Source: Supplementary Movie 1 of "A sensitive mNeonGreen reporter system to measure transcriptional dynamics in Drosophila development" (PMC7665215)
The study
The authors build a fluorescent protein reporter, based on the fast-maturing mNeonGreen, to follow enhancer activity in living early Drosophila melanogaster embryos, and use it on native and synthetic enhancers of the segmentation network.

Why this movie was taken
It is the basic test of the reporter on a well-known enhancer, hb_ant (hunchback anterior). The embryo comes from homozygous hb_ant-mNeonRep parents and is otherwise untreated. The one channel is mNeonGreen fluorescence in false colour; the reporter protein carries nuclear localization signals. It reports enhancer activity indirectly, because mRNA and protein must be made and the protein must mature (about 7 min). The embryo also autofluoresces, strongly at the vitelline membrane, which outlines it. Single panel, whole embryo; confocal, described as a maximum intensity projection (3 planes, 7.5 µm apart). One frame per minute, clock from -25 to 75 min; in the paper, time zero is the onset of nuclear cycle 14. Scale bar 50 µm. Anterior and dorsal are not labelled in the frames.

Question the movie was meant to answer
Where and when does reporter fluorescence appear in the embryo, and how does its pattern change over time?

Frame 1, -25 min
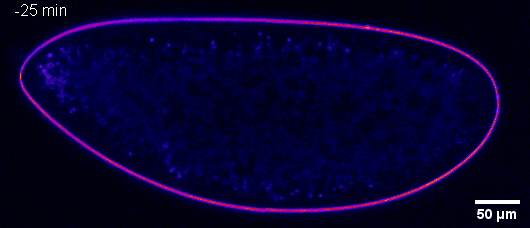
The embryo is a syncytium at this stage: its nuclei share one cytoplasm and divide almost synchronously without membranes between them. If time zero is the onset of nuclear cycle 14, it is probably in cycle 12 or thereabouts, with most nuclei already at the cortex. From other work, maternal bicoid mRNA at the anterior pole yields a Bicoid protein gradient, and Bicoid, helped by factors such as Zelda and by Hunchback itself, activates the anterior hunchback enhancer. Here that enhancer drives mNeonGreen, which nuclear localization signals should concentrate in nuclei near where its mRNA is translated. The experiment asks where and when that readout emerges, bearing in mind that transcription, translation and roughly 7 min of maturation delay it.

For now, the embryo shows no recognizable reporter pattern. The autofluorescent vitelline membrane outlines it, and the peripheral cytoplasm, where nuclei should lie, is a dark rim without a regular nuclear array. The faint interior haze and scattered granules along its edge are probably yolk autofluorescence. Granules cluster at the tapered pole, probably the anterior, but they are irregular and some look ring-like, so I would not call them reporter-filled nuclei. The enhancer may already be active, but its protein is not yet detectable above background.

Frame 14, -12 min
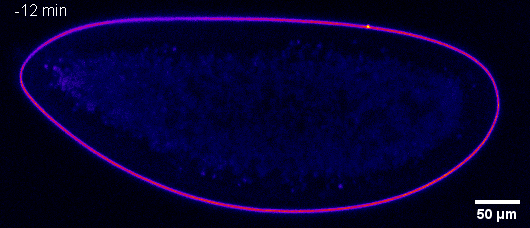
The embryo is clearing yolk from its cortex, giving the nuclei a deeper layer of yolk-free cytoplasm. The dark peripheral rim roughly doubles in depth, from about 20-24 to 46-47 µm, while the vitelline outline stays put, so focus drift is an unlikely cause. The steepest retreat falls between about -19 and -14 min, on both flanks, and it leaves the yolk mass more compact and smoothly bounded, with only a few granules in the rim.

The step may accompany mitosis 12 and entry into cycle 13, although no nuclei or spindles are resolved here to confirm that. Its driving force is not visible. In other work, cortical contractions tied to the cell cycle drive large cytoplasmic flows, but chiefly in cycles 4-6, with smaller flows later (PMC10645513), so I would not assume the same mechanism here.

The granule cluster at the probable anterior pole moves inward with the yolk and dims slightly, supporting its reading as yolk rather than reporter-filled nuclei. No nuclear mNeonGreen is yet detectable, so the enhancer could be active with its protein still too scarce or immature to see.

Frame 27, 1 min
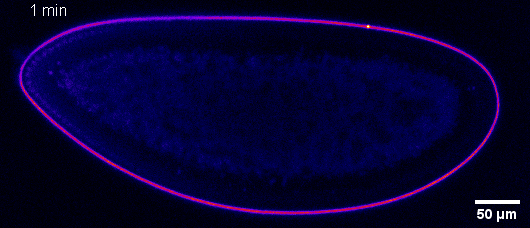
The anterior nuclei are now importing enough mature mNeonGreen to be seen, the first recognizable reporter signal. The peripheral cytoplasm at the tapered pole gains a faint diffuse haze from about -5 min. By 1 min the signal gathers into a single row of evenly spaced nuclei just under the surface, fading along both flanks. This supports calling that pole anterior.

The diffuse-to-nuclear switch coincides with the onset of cycle 14. Probably the reporter was dispersed while nuclear envelopes were open in mitosis 13, and the reformed nuclei are re-importing it through its localization signals; the division itself is not resolved. Sharper contrast therefore reflects relocation as well as new protein.

Given the delays of translation and maturation, this protein must come from transcription in cycle 13 or earlier. The visible cap need not mark the enhancer's limit: nuclei with most Bicoid may simply cross the detection threshold first. The inner granules stay with the yolk, separate from this nuclear row.

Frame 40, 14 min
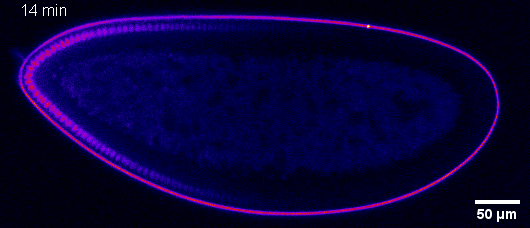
The anterior nuclei are now accumulating mNeonGreen quickly, and the enhancer's domain emerges as a broad cap covering roughly the anterior 40 to 45% of the embryo. Nuclei at the pole brighten steadily from 1 to 14 min, while nuclei further along both flanks appear progressively later, and the posterior stays dark. This supports the earlier suspicion that the first cap was a detection limit: the spread is probably successive nuclei crossing threshold rather than a travelling wave of activation.

The nuclear row stays continuous, without the dispersal expected at mitosis, as fits the long cycle 14 interphase. Relocation after division therefore cannot explain the sustained rise; continuing synthesis and maturation probably do, using mRNA made in cycle 13 and early cycle 14. A faint haze beneath the polar nuclei may be reporter awaiting import.

The posterior edge fades gradually. Bicoid-dependent differences in transcription could cause this, as could reporter spreading through shared cytoplasm, so the slope is not a direct map of enhancer activity.

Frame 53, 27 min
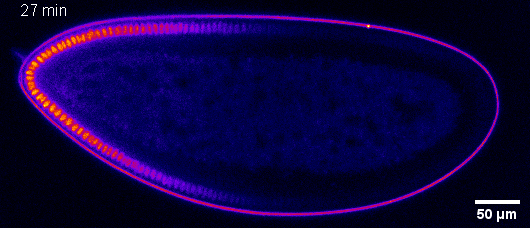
The anterior nuclei keep loading mNeonGreen, and the hb_ant domain is now filling in more than spreading. Nuclei brighten steadily from 14 to 27 min, first at the pole and then along both flanks, so a broad cap of strongly labelled nuclei replaces the earlier polar maximum. The detectable edge advances more slowly than before, reaching about 50% of the length on the curved flank and 55-60% on the flatter one; posterior nuclei beyond it are still almost dark. This fits nuclei with less reporter crossing threshold later, within a domain limited by Bicoid.

The continued rise does not prove that the enhancer is still firing. In other work, Bicoid-dependent hunchback transcription is shut down early in cycle 14 (PMC3639989), and in this paper's MS2 recording of the same enhancer the active spots peak near 6 min and fall by more than half by 27 min. Existing mRNA can still be translated and its protein mature.

The nuclei also lengthen perpendicular to the surface, from roughly 10 to 13 µm, with clearer gaps between them. This matches the microtubule-dependent elongation known from cellularization, though membranes are unlabelled here. Haze thickens in the cytoplasm beneath the brightest nuclei and around the anterior yolk, probably reporter not yet imported, with some out-of-focus light.

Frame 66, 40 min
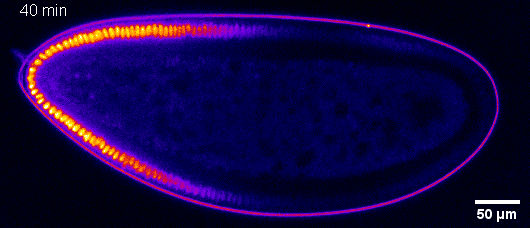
The anterior nuclei keep gaining mature mNeonGreen, so output within the hb_ant domain is still building about 40 min into cycle 14. They brighten steadily, and the strongly labelled zone extends back along both flanks while its faint edge barely moves. That pattern fits rising reporter levels within a fixed domain, rather than recruitment of new nuclei. Synthesis and maturation must still outpace loss, although persistent mRNA could sustain this after enhancer activity falls. Haze also thickens beneath the brightest nuclei, probably reporter in the basal cytoplasm plus some out-of-focus light.

From about 30 min the posterior cortex is no longer uniformly dark: a very weak band emerges on the flatter flank, centred near 80% of the way from the anterior pole. A fainter one follows on the curved flank from about 36 min, nearer the posterior pole, as a stripe encircling the embryo would give. In other work the endogenous posterior hunchback stripe also arises in mid cycle 14, independently of direct Bicoid input and from both hunchback promoters (PMC3639989). The same reporter driven by Kr_CD2 or Bcd3 shows no such rise, so changing background is unlikely and weak posterior activity of this construct is the better reading.

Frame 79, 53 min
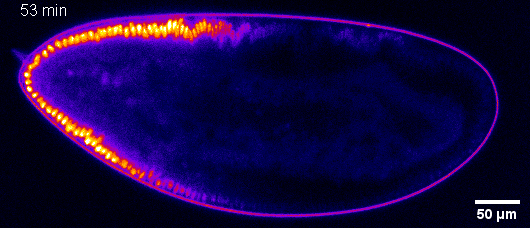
The blastoderm is leaving its static phase and beginning gastrulation, so cell movement now reshapes the reporter pattern. Until about 44 min the labelled nuclei stay in an even row. From about 46-47 min those on the flatter flank stagger in depth, and by 53 min the row is kinked near 35% and again near 45% of the length from the anterior pole. The first kink is near where the cephalic furrow normally forms, but no deep cleft is visible yet.

The weak posterior band on the flatter flank becomes jagged and shifts anteriorly, from about 77% to 69%, while the neighbouring yolk boundary dents inward. That fits a dorsal flank, with posterior tissue beginning to move forward as the germband extends. The fainter posterior signal on the opposite, ventral flank instead slides toward the posterior pole, as tissue moving around that pole would.

Anterior nuclei stay bright but stop brightening from about 46 min, probably because stable reporter persists after most transcription has ended: in the paper's MS2 recording of this enhancer few active spots remain by 45 min. The strongly labelled ventral stretch begins to dim toward the trunk, so shifts in the domain edge can no longer be read as enhancer regulation alone. Rounded spots in the anterior yolk brighten and spread inward, possibly yolk nuclei importing reporter.

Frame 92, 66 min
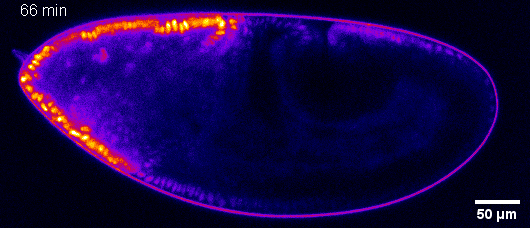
Gastrulation now moves labelled cells on every side, while anterior cells probably enter the patterned mitoses of cycle 14. The dorsal kinks deepen into folds by 57-59 min, then the anterior one shifts backward and crowds against its weak neighbour. From about 54 min labelled nuclei leave the ventral head row and spread as a field beneath it, probably mesoderm or anterior gut cells folding inward, although the side wall of the cephalic furrow could add to it. Bright ventral head nuclei then end abruptly beside weaker trunk nuclei, probably at that furrow, so folding sharpens what was a graded border.

The weak dorsal band moves anteriorly and compresses. Separately, from about 57 min, labelled cells from the ventral side round the posterior pole and travel forward dorsally; by 63 min they form a sheet with an inward-curled lip. A cleft, probably the posterior midgut opening, divides this sheet from the band ahead of it, and the yolk bends around the unlabelled mass beneath. The sheet brightens as it arrives, through accumulating reporter, tissue entering these optical planes, or both.

From about 58 min, stretches of the anterior row lose discrete nuclei yet stay bright, first on the dorsal side, while neighbouring nuclei remain distinct. Nuclear-envelope breakdown in mitotic domains would release the reporter this way; in other work these domains first appear on the head about 13-20 min after gastrulation starts (PMC12527948). Out-of-focus movement could contribute. Less nuclear contrast therefore need not mean lost reporter or enhancer shutdown.

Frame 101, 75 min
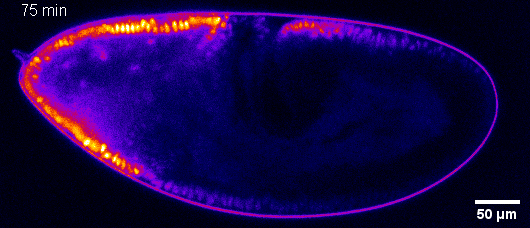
Germband extension, with midgut invagination, keeps carrying posterior tissue forward over the dorsal side. The leading edge of the labelled sheet advances about 60 µm, squeezing the weakly labelled dorsal cells ahead of it against the sharp back edge of the head domain. The yolk in front of the dark mass, probably the invaginated midgut primordium, shifts forward with it.

As it moves, the front of the sheet nearly doubles in brightness, levelling off after about 73 min, and its nuclei become distinct, with weaker cells trailing behind. Accumulating reporter probably explains most of this, although nuclear re-import and changing depth could contribute. The same reporter under Kr_CD2 or Bcd3 shows no such sheet, so the expression probably depends on hb_ant rather than on surrounding construct sequences alone; one embryo cannot exclude an effect of the line.

In the head, the dorsal stretch that had become diffuse regains discrete nuclei from about 69 min, while by 75 min nuclei at the pole and adjoining ventral flank have blurred into a continuous bright layer. This staggered loss and recovery supports mitotic domains, with reporter released and then re-imported. Haze also thickens beneath the ventral head layer, where nuclei had earlier moved inward, probably from displaced cells and out-of-focus light.

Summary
The early embryo turns its maternal anterior-posterior polarity into zygotic transcription. From other work, a Bicoid gradient activates the hb_ant enhancer, which here drives nuclear mNeonGreen. From -25 to about -6 min the syncytium shows yolk autofluorescence but no recognizable reporter, while yolk withdraws from the cortex. A faint anterior haze at about -5 min becomes a row of labelled nuclei by 1 min, probably as nuclei re-form after mitosis 13 and import the reporter.

During cycle 14 the nuclei load reporter continuously: a broad anterior cap forms by 14 min, its edge reaches 50-60% of the length by 27 min, and then it mainly brightens until about 46 min. Translation, maturation and persistence let protein accumulate while transcription falls. A weak posterior band appears from about 30 min dorsally and 36 min ventrally. From about 46 min gastrulation movements fold and displace labelled cells, and from 54 min some ventral head nuclei move inward. By 75 min germband extension has carried a brightening posterior sheet around the pole and forward dorsally, while the head keeps strong signal.

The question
Reporter fluorescence appears first in anterior polar nuclei, recognizable at 1 min and absent at -25 min. It spreads along both flanks to a graded edge by 27 min, at about 50% of the length ventrally and 55-60% dorsally, then intensifies within that domain and levels off from about 46 min. A weak posterior signal joins late, and by 75 min tissue movement separates a bright head domain from a dorsal posterior sheet.

The movie answers clearly for fluorescence, but only partly for enhancer activity. The paper's MS2 recording of the same enhancer shows the gap: active spots are present in cycle 13, peak near 6 min of cycle 14 and are nearly gone by 45 min, while reporter protein is still at its height. Reporter diffusion may soften the edge, and movement confounds position after about 46 min. One embryo cannot show variability.

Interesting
The posterior signal splits. Its dorsal part moves forward and is squeezed ahead of the midgut cleft; its fainter ventral part seems to round the posterior pole and become the brightening sheet behind the cleft. The construct may have weak posterior activity resembling the endogenous posterior hunchback stripe, which arises in mid cycle 14 without direct Bicoid input (PMC3639989). The same reporter under Kr_CD2 or Bcd3 lacks it. I am confident of cellular signal, fairly confident of two populations, less of enhancer origin. Enhancerless and mutated-site constructs, in situ hybridization for reporter RNA, and nuclear tracking would test this.

Stretches of head nuclei blur and recover at different times from about 58 min. Nuclear-envelope breakdown in mitotic domains could release and then re-import reporter; I am moderately confident. A histone-RFP marker, or a string (Cdc25) mutant, which blocks these divisions, would separate mitosis from focus changes.

Rounded spots appear in the anterior yolk by about 36-40 min, brighten and persist. Yolk nuclei may import reporter made nearby or express it themselves. Similar late spots occur with Kr_CD2, whose head is also bright, but not with the weak Bcd3 reporter, which favours reporter over autofluorescent granules; confidence is moderate. Labelling histones and detecting nascent reporter RNA would distinguish import from expression.

